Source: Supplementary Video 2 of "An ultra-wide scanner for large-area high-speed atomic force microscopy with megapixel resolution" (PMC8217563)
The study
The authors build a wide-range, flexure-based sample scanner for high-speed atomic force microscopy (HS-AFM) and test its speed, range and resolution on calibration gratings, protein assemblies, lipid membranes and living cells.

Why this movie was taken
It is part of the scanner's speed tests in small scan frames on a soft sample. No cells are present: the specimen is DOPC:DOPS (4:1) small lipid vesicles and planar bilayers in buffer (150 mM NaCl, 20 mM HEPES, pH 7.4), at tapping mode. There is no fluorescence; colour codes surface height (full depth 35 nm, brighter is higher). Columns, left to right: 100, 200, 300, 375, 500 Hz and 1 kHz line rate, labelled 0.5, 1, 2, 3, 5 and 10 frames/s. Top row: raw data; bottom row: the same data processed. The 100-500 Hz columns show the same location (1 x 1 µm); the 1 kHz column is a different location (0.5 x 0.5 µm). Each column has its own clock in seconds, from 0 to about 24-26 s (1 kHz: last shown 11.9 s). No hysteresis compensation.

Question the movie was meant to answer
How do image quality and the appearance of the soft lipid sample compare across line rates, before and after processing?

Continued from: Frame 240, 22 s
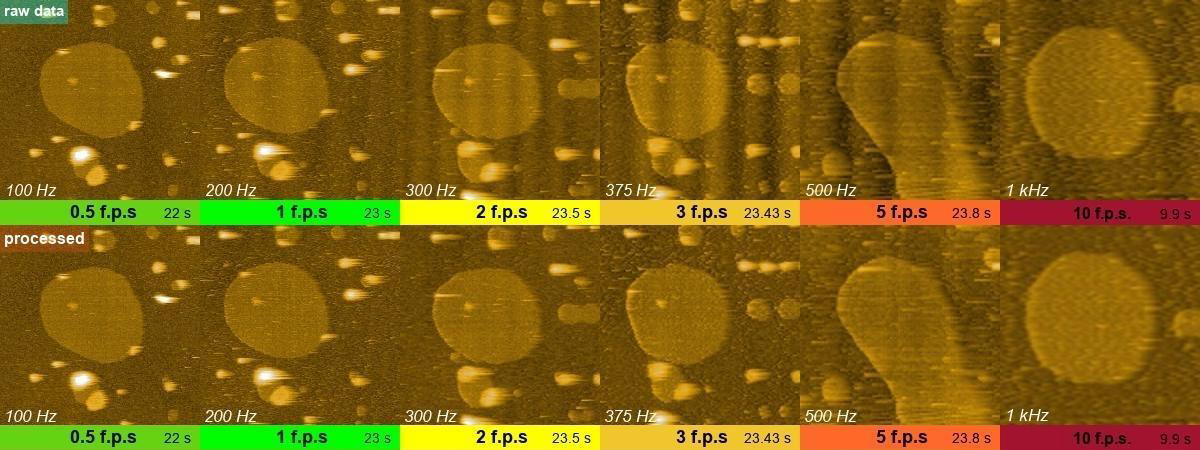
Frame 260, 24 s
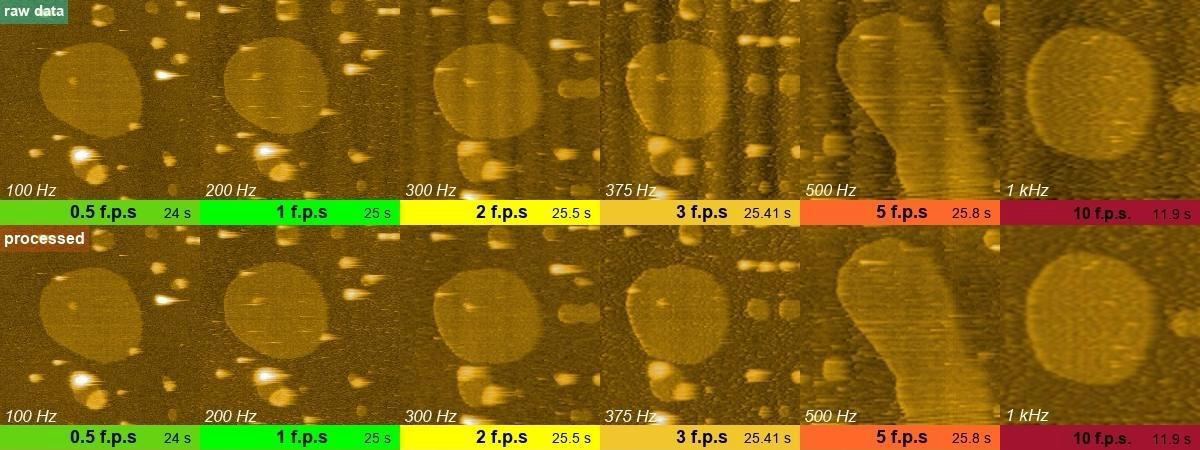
The lipid stays in its slowly evolving state to the end of this interval, with no new fusion, detachment or rupture. At 500 Hz the fused patch and its neighbouring small bodies shift together by roughly 80 nm, which again fits field drift. This exposes more of the neck and second lobe: the left flank now bends at a shallow concave corner and then runs almost straight down. Drift therefore probably explains the lower-flank broadening at 23.6-23.8 s, though not the abrupt outward step near 18.5 s, which came while the field stood still. The sheet is still not a disc some 18 s after fusion, as drag or pinning would predict.

At 300 Hz the main patch's lower rim briefly stretches toward the body below it at 24 s and is normal by 24.5 s, probably a tracking or scan distortion. The low disc beside the patch at 300 and 375 Hz persists. The 1 kHz patch ends its replay intact, with streaks but no lasting hole, so fast tapping degrades edge tracking more visibly than it damages the membrane.

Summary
This cell-free system combines fluid DOPC:DOPS bilayer patches with small taller bodies, probably vesicles, on a solid support. Edge tension favours round patches, while drag or pinning at the support probably slows their movement and reshaping. At 100-375 Hz, the main patch keeps its outline and pinned bump for about 25 s. Between the 200 and 300 Hz recordings a tall body beside it is replaced by a low disc, probably a collapsed vesicle. At 300 Hz, a tall rim body breaks into streaks at 4.5 s and is gone by 6 s, probably dislodged by the tip, and the bilayer beside it survives. At 500 Hz, two large patches meet along about 70 nm of rim for over 7 s, then fuse between 7.4 and 7.6 s. Their bridge reaches about 180 nm by 8.2 s and widens ever more slowly. One flank of the neck steps outward near 18.5 s, yet the sheet is still tapered at 25.8 s. The 1 kHz patch stays intact for its 11.9 s, which are then replayed.

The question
The movie answers this partly. Patches remain recognisable at every rate. The 100-200 Hz scans (0-25 s) show the cleanest rims and small bodies. At 300-375 Hz, banding and grain increase, and bodies near the turning edge are imaged twice as mirror images; small field shifts make these doubles appear to join (300 Hz, 8 s) or part (375 Hz, 11.2 s). At 500 Hz and 1 kHz, rims soften and streak (0, 8.6 and 25.8 s). Processing removes most vertical bands but not streaks, blurred edges, mirror images or all the 1 kHz ripple (8.6 s). Lasting membrane tearing is not seen, but lipid rearranges at 300 and 500 Hz. Speed cannot be isolated as the cause: recordings were separate, and lines per frame fall from about 200 to 100. The 1 kHz scan covers another, half-width area, so its tip speed roughly matches that at 500 Hz.

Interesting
First, the fused sheet at 500 Hz remains non-circular about 18 s after fusion. Support drag or pinning could limit lipid flow, and the flank's single step near 18.5 s could be a pinned rim letting go. Fusion is fairly certain; the cause is less so, because the second lobe is cropped and tip tracking worsens during the step. Wider scans on supports of different adhesion, or at different calcium concentrations, would test this, with fluorescence recovery checking lipid mobility.

Second, the two large patches lie edge to edge for over 7 s before fusing. A hydration, charge or pinning barrier may hold the rims apart until a fluctuation or the tip closes the gap; repeated scanning is known to drag sparse DOPC on mica into larger patches [PMC3588056]. I am moderately confident of the wait, since any gap is too narrow for the tip to resolve. Varying salt, DOPS content and tapping force over many pairs, with no-scan intervals and lipid-mixing dyes, would separate these causes.

Third, the rim body lost at 300 Hz leaves its neighbouring bilayer intact, suggesting weaker attachment than the patch. Its loss is clear, but tip removal, spontaneous release and fusion remain possible. Repeated trials at several tapping forces, with no-scan intervals and labelled vesicles, would separate them.

